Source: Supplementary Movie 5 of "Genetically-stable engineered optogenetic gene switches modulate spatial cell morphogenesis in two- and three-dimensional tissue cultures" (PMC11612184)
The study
The authors insert light-controlled gene switches into the genomes of mammalian cell lines and test them in flat cultures and 3D spheroids. In the CHO-K1 NecrOpto line, a blue-light switch controls a gene for an MLKL fragment, chosen as an effector of necroptosis (a lytic form of cell death).

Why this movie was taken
It is part of the tests of local laser stimulation in 3D spheroids. A CHO-K1 NecrOpto spheroid was stimulated locally with a 488 nm confocal laser and also imaged at about 30 min intervals, with partial confocal z-stacks (405 and 488 nm lasers) plus brightfield and epifluorescence stacks. Green is EGFP, made constitutively by the cells; blue is SYTOX Blue, which stains nuclei of dead cells. Single panel, 43 frames; the printed clock runs from 00:00 to 23:48 h. Scale bar 100 µm. The stimulated region is not marked, and whether one plane or a projection is shown is not stated.

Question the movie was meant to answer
Do the EGFP and dead-cell signals change in the spheroid under this combined stimulation and imaging, and if so when and where?

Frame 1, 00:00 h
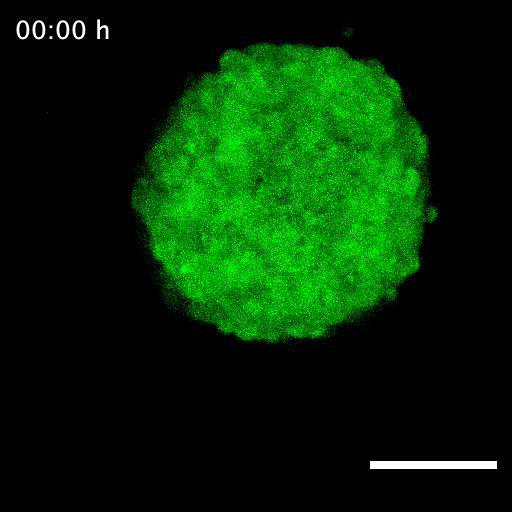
The CHO-K1 cells here have packed into a compact, roughly round spheroid about 240 µm across, and at the start it appears alive and intact. Each cell makes EGFP constitutively and holds it behind its plasma membrane, so the signal reports both expression and retention of cytoplasm. It fills the spheroid out to a scalloped rim of rounded surface cells, with mild unevenness that probably reflects cell-to-cell expression and depth. The few small dim gaps near the centre could be spaces between cells or weakly expressing cells. No SYTOX Blue is visible; because this DNA dye enters only permeable cells, few if any cells in the imaged region have lost membrane integrity, though a deep core could escape detection.

The cells also carry a blue-light switch controlling a gene for an MLKL fragment. In natural necroptosis, RIPK3 phosphorylates MLKL, which then oligomerises and permeabilises the plasma membrane; an active fragment would be expected to bypass that upstream signalling, as fusions of the N-terminal four-helix bundle do in other cells (PMC9709077). Light must first drive transcription and translation, so any killing should lag by hours, with EGFP lost and nuclei taking up SYTOX Blue. The experiment asks whether death follows local stimulation, but the repeated 488 nm imaging could itself trigger the switch more widely, and bleaching could also dim EGFP.

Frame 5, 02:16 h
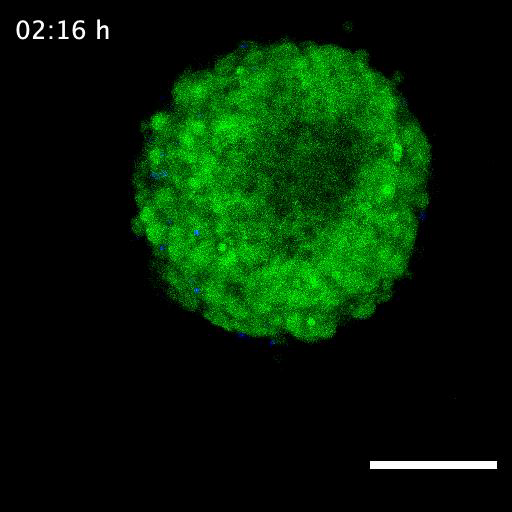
Over these two hours the cells in an off-centre interior zone lose about half of their EGFP signal, while the spheroid keeps its overall size and the outer cells around the zone dim far less. The zone is slightly dimmer by 00:34 h, about 30% down by 01:08 h, and roughly 75 µm wide by 02:16 h. If MLKL-fragment pores had opened there, cytoplasmic EGFP would leak out and nuclei would take up SYTOX Blue, yet the zone shows no SYTOX Blue. Lysis is an unlikely cause, because a companion spheroid protected from killing by erythromycin develops the same dim, SYTOX-free core within hours. Light loss at depth, a known limit of confocal imaging in large spheroids (PMC4909318), a changed optical section, or bleaching that core cells replace slowly would fit better; dye or 405 nm light may also reach the core poorly.

A few cells or fragments near the surface, mostly along one flank, do become SYTOX-positive, starting by 00:34 h. Most spots are only a few micrometres wide, suggesting condensed nuclei or debris. They come early for newly transcribed MLKL, and the protected spheroid shows at least as many by the same time, so they are probably background death rather than leaky expression. Cells on that flank also stand out as separate rounded bodies; protected surface cells do the same, so this need not reflect MLKL.

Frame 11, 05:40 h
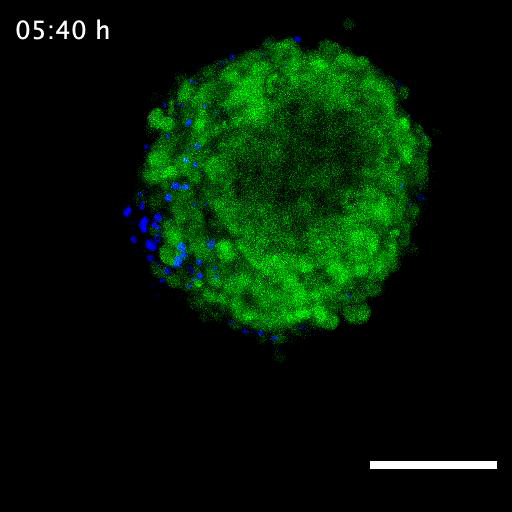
Cells along one flank are now losing membrane integrity in growing numbers, so death is concentrating locally rather than spreading evenly. A few SYTOX-positive nuclei gather there from about 03:24 h, but the numbers rise above those of the erythromycin-protected companion only from 04:32 h, when nuclei brighten and cluster at the surface. By 05:40 h the outermost ones lie where EGFP-filled rim cells used to be. Dye entry together with loss of cytoplasmic EGFP fits lysis, and the delay of about four and a half hours fits a switch that must first transcribe and translate the MLKL fragment. The flank is probably the stimulated region, though this is unmarked: in another companion spheroid, unprotected and locally stimulated, one bounded patch dies on a similar schedule.

Surviving flank cells round up, and a dark cleft opens from about 04:32 h between them and the interior. Lost cell–cell contact could explain it, but protected surface cells also round and loosen, so MLKL activity is not required for the rounding. The dim interior zone widens to roughly 90 µm but stays SYTOX-negative, so its EGFP loss still cannot be read as death. Elsewhere, only scattered surface cells are stained, no more than in the protected spheroid.

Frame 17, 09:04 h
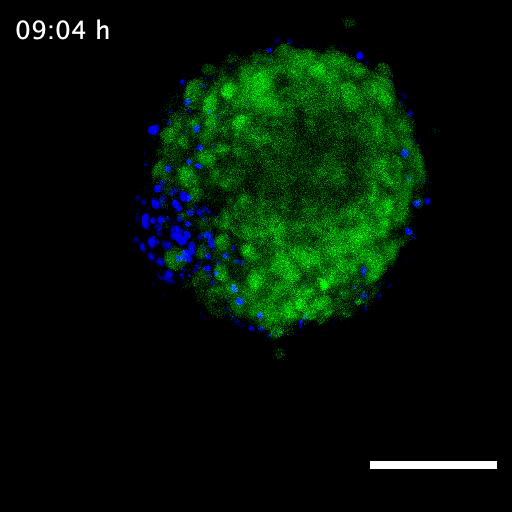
The cells on the affected flank have now mostly lysed, turning scattered death into a nearly continuous dead sector reaching about 50 µm into the spheroid. SYTOX-positive nuclei accumulate steadily, advancing inward from the rim as EGFP between them disappears. By 07:22 h they line the dark cleft, so that gap probably includes cells that had already leaked their EGFP as well as lost contacts.

The progressive recruitment fits cells reaching a lethal MLKL-fragment level at different times, through differences in light dose or expression; one rounded cell amid the dead nuclei still retains EGFP. Damage spreading from lysed neighbours is an alternative: in an epithelial line, necroptosis hastens death of abutting cells that are themselves primed to die (PMC7305196). Most stained nuclei stay in place, so the corpses remain lodged in the tissue. Along the adjoining rim, EGFP-positive cells round up and separate, which protected spheroid cells also do to some degree.

More surface cells elsewhere also stain, especially from about 07:22 h, and by 09:04 h roughly twice as many as in the erythromycin-protected companion. Part of this is background death, but the excess suggests that imaging light is beginning to switch cells outside the flank. The dim interior remains SYTOX-negative, so its state is unresolved.

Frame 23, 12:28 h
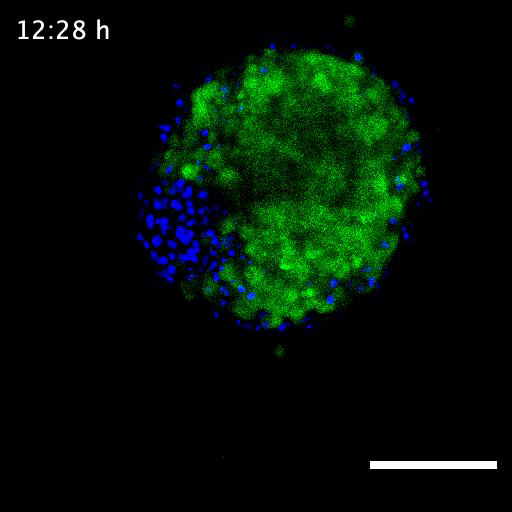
The dead sector has nearly run out of cells to kill: its SYTOX-positive nuclei hold their positions and its inner front advances by only about 4 µm, so local lysis is approaching a plateau. The rounded cell that still held EGFP among the corpses loses it by 09:38 h, within a single imaging interval, supporting abrupt but staggered killing of cells within one zone. The limited advance argues against strong spread from lysed neighbours and fits a bounded light dose, although the stimulated region remains unmarked.

Death continues more slowly around the rest of the surface. SYTOX-positive nuclei accumulate along most of the rim, increasingly outside a thinning, scalloped EGFP-positive layer, and cells flanking the dead sector also lose EGFP. Outside the sector there are now nearly three times as many stained nuclei as in the erythromycin-protected companion, whose count has levelled off. Ordinary surface-cell death therefore explains only part of the spread, and switching by imaging light is the likelier cause of the rest.

An EGFP-poor wedge now joins the dead sector to the dim interior. It is largely SYTOX-negative, so it could contain emptied cells, poorly stained or poorly detected nuclei, or bleached living cells.

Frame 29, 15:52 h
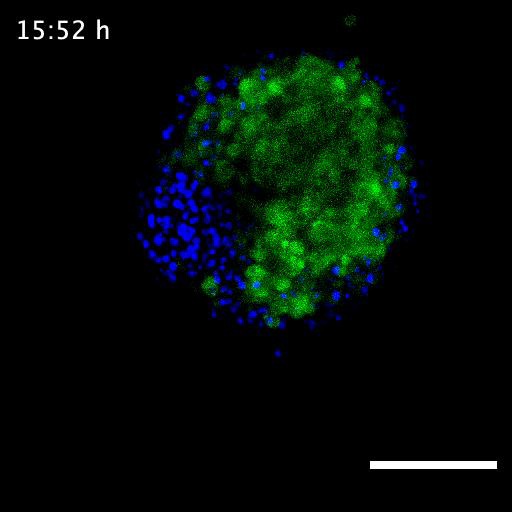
Lysis continues at the margins of the dead sector, so the plateau I described applies to its core but not its edges. EGFP-positive cells bordering the sector gradually disappear while more SYTOX-positive nuclei appear, and the stained front moves about 10 µm farther inward, especially along one inner edge. At the sector's other edge, a bright rim cluster persists until 15:18 h, then largely loses EGFP by 15:52 h, with stained nuclei among the few rounded survivors.

A detached cell just outside the spheroid gives the clearest single-cell sequence: it retains EGFP through 13:36 h, then shows SYTOX instead at 14:10 h. Permeabilisation can thus be abrupt and needs no contact with dying neighbours. Detachment alone is a weaker explanation than switching by imaging light, because a detached pair beside the erythromycin-protected spheroid keeps its EGFP for 24 h, though these are very few cells.

The EGFP-retaining mass shrinks and breaks into rounded cells, perhaps through weakened adhesion or loss of neighbours. Its interior remains SYTOX-negative with faint, patchy EGFP, so at least some cells there probably remain intact. The wedge darkens further with little staining beyond its outer edge, leaving its fate unresolved.

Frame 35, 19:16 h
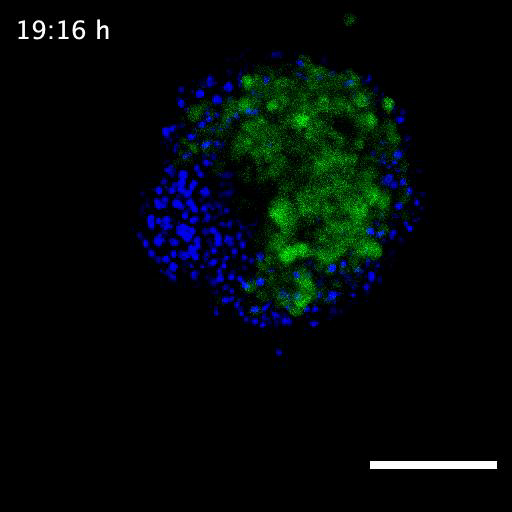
Lysis is now moving along the spheroid's margin more than into its depth, leaving a shrinking living core inside a shell of corpses. SYTOX-positive nuclei in the original dead sector barely move, while EGFP-filled cells beside one edge of it drop out. One rounded survivor there persists until 16:26 h and is gone by 17:00 h, with SYTOX rising in its place, and stained nuclei now form an almost continuous band along the adjoining rim. Rounded cells at the sector's other edge also lose EGFP, more gradually. The erythromycin-protected companion keeps a nearly complete living rim at this time, so ordinary surface death cannot account for most of the band; staggered switching by imaging light fits better.

The wedge empties further of EGFP, and faintly stained nuclei show at its outer edge from about 17:34 h. Some of its cells have therefore probably lysed, with weak dye or light access at depth hiding others. A small EGFP-free gap is also visible within the core by 18:42 h. The once-dim interior now shows EGFP nearly matching what surrounds it, but largely because the surroundings have faded: its own signal recovers only modestly and stays below half of its starting level. It remains SYTOX-negative, so many cells there are probably intact, and partial EGFP resynthesis, cell rearrangement or a clearer light path through emptied tissue could explain the small rise.

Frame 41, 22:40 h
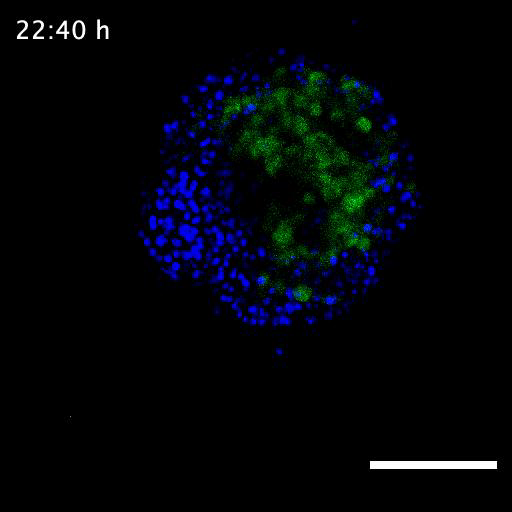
Lysis is probably now reaching the living core, which earlier lost cells mainly at its margins. The EGFP-filled mass thins and opens into gaps, most clearly from 21:32 h, as the wedge extends inward toward the enlarging second cavity, with only dim or isolated EGFP-positive cells left between them. A SYTOX-positive spot lies at that cavity's edge by 20:24 h and faint stained nuclei appear inside it by 22:06–22:40 h, so some interior cells have probably permeabilised. Elsewhere in the gaps staining is sparse, so deep death may be under-detected; bleaching could explain an overall dimming, but less easily these discrete holes.

Individual cells still fail abruptly. A bright cell beside the wedge becomes compact and brighter by 20:24 h, then is gone by 20:58 h. A second detached cell outside the spheroid likewise brightens, about doubling its peak EGFP from 18:42 to 20:24 h, then loses it by 20:58 h and is weakly SYTOX-positive by 22:40 h. Rounding or shrinkage that concentrates EGFP before the membrane gives way is possible, as is a shift in focus. The EGFP-positive cluster at the margin collapses to few survivors among stained nuclei. Death of two detached cells fits switching by imaging light, although background death of such isolated cells cannot be excluded.

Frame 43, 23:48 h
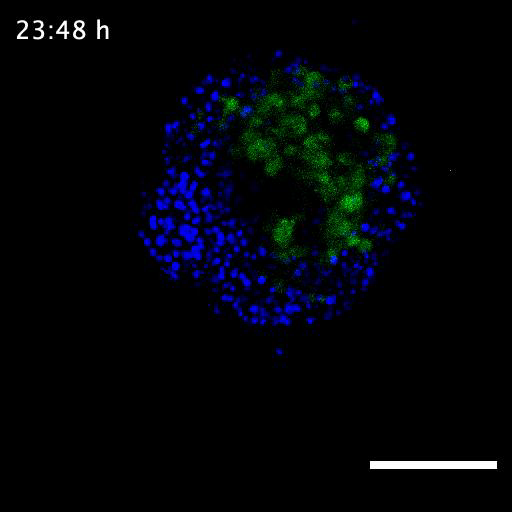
Living cells keep dropping out one by one as the movie ends, leaving the remaining core broken into rounded, separating survivors. The small EGFP-positive cell between the wedge and the second cavity is lost by 23:14 h, merging them into one EGFP-poor space. The bright survivor in the dead band along the margin also disappears by then, among already stained nuclei. The bridge of cells bordering the cavity then thins and breaks by 23:48 h, leaving a nearly isolated EGFP-retaining cell or small group. These losses fit continued staggered lysis, but SYTOX does not clearly rise in the merged space, so death there remains incompletely confirmed.

The original dead sector stays unchanged, its corpses still lodged in place. Over the day, death began on one flank within hours and later involved most of the margin and probably some interior. The erythromycin-protected companion, imaged for as long, keeps its EGFP-positive rim and gains only scattered stained cells, so most of this death probably depends on the switched gene. A locally stimulated, unprotected companion keeps its dead patch confined for about 20 h, so the spread here is not an inevitable sequel of local killing. Local switching followed by activation by imaging light is the best reading, though the target is unmarked and each comparison is a single spheroid.

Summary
CHO-K1 cells in this spheroid constitutively make EGFP and carry a blue-light switch for an MLKL fragment, which should permeabilise the plasma membrane once enough accumulates. Lysing cells then lose EGFP, and their nuclei admit SYTOX Blue. At 00:00 h the imaged cells retain EGFP and show no SYTOX. Scattered surface staining begins by 00:34 h, too early for newly made MLKL and no more frequent than in an erythromycin-protected companion spheroid. From 04:32 h death on one flank rises above that background, is clear by 05:40 h, and forms a nearly continuous dead sector about 50 µm deep by 09:04 h. The sector's inner advance is small by 12:28 h, but cells at its edges keep dying, and by 19:16 h corpses line most of the margin. From about 21:32 h the EGFP-retaining core opens widely into gaps, and by 23:48 h only rounded, separating survivors remain. Individual cells fail at different times, probably because light dose, expression or sensitivity varies. Most corpses in the original sector stay lodged in place.

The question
Largely answered. Both signals clearly change: SYTOX-positive nuclei accumulate first on one flank (05:40 h), where EGFP is replaced by a dense dead sector (12:28 h). Death then involves most of the margin (19:16 h) and probably part of the interior (23:48 h). The early bias and hours-long delay fit local switching. For the later spread, companion movies help: an erythromycin-protected spheroid keeps its living rim for 24 h with only scattered stained cells, so most death here probably depends on the switched gene; a locally stimulated, unprotected spheroid keeps its dead patch confined for about 20 h, so local killing need not spread. Activation by imaging light is therefore the best explanation, and the authors describe this movie as unspecific induction by extensive imaging. Remaining limits are the unmarked target and one spheroid per condition. Interior timing is less certain: EGFP can fall through bleaching, light loss at depth or a changed optical section, and dye or 405 nm light may reach the core poorly.

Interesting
First, interior cells lose about three quarters of their EGFP signal by about 04:00 h without SYTOX. The protected spheroid's core dims similarly, so lysis is an unlikely cause. By 19:16 h the interior nearly matches its surroundings, mainly because those have faded; its own signal recovers only to about 40% of the start. Bleaching with slow resynthesis, optical depth or rearrangement could contribute. Repeating at several 488 nm doses with a light-independent second fluorophore would separate these.

Second, surviving cells round up and separate beside dying ones, from 05:40 h and throughout the core by 23:48 h. Protected surface cells also round up, so at the surface this needs no MLKL; the break-up of the core is seen only here. Sublethal MLKL-fragment activity might weaken adhesion, or lost neighbours might simply release cells. I am fairly sure of the rounding, unsure of its cause. Imaging cadherin or actin with a membrane-integrity dye, against a pore-dead fragment, would test this.

Third, two detached cells lose EGFP abruptly (by 14:10 h and 20:58 h); the first is SYTOX-positive at once, the second only weakly by 22:40 h. Lysis therefore need not require contact with dying neighbours. A detached pair beside the protected spheroid keeps EGFP for 24 h, which favours imaging light over detachment, but diffusible damage remains possible and the numbers are tiny. Isolated switch-positive and switch-lacking cells, with and without imaging light or lysate, would discriminate.

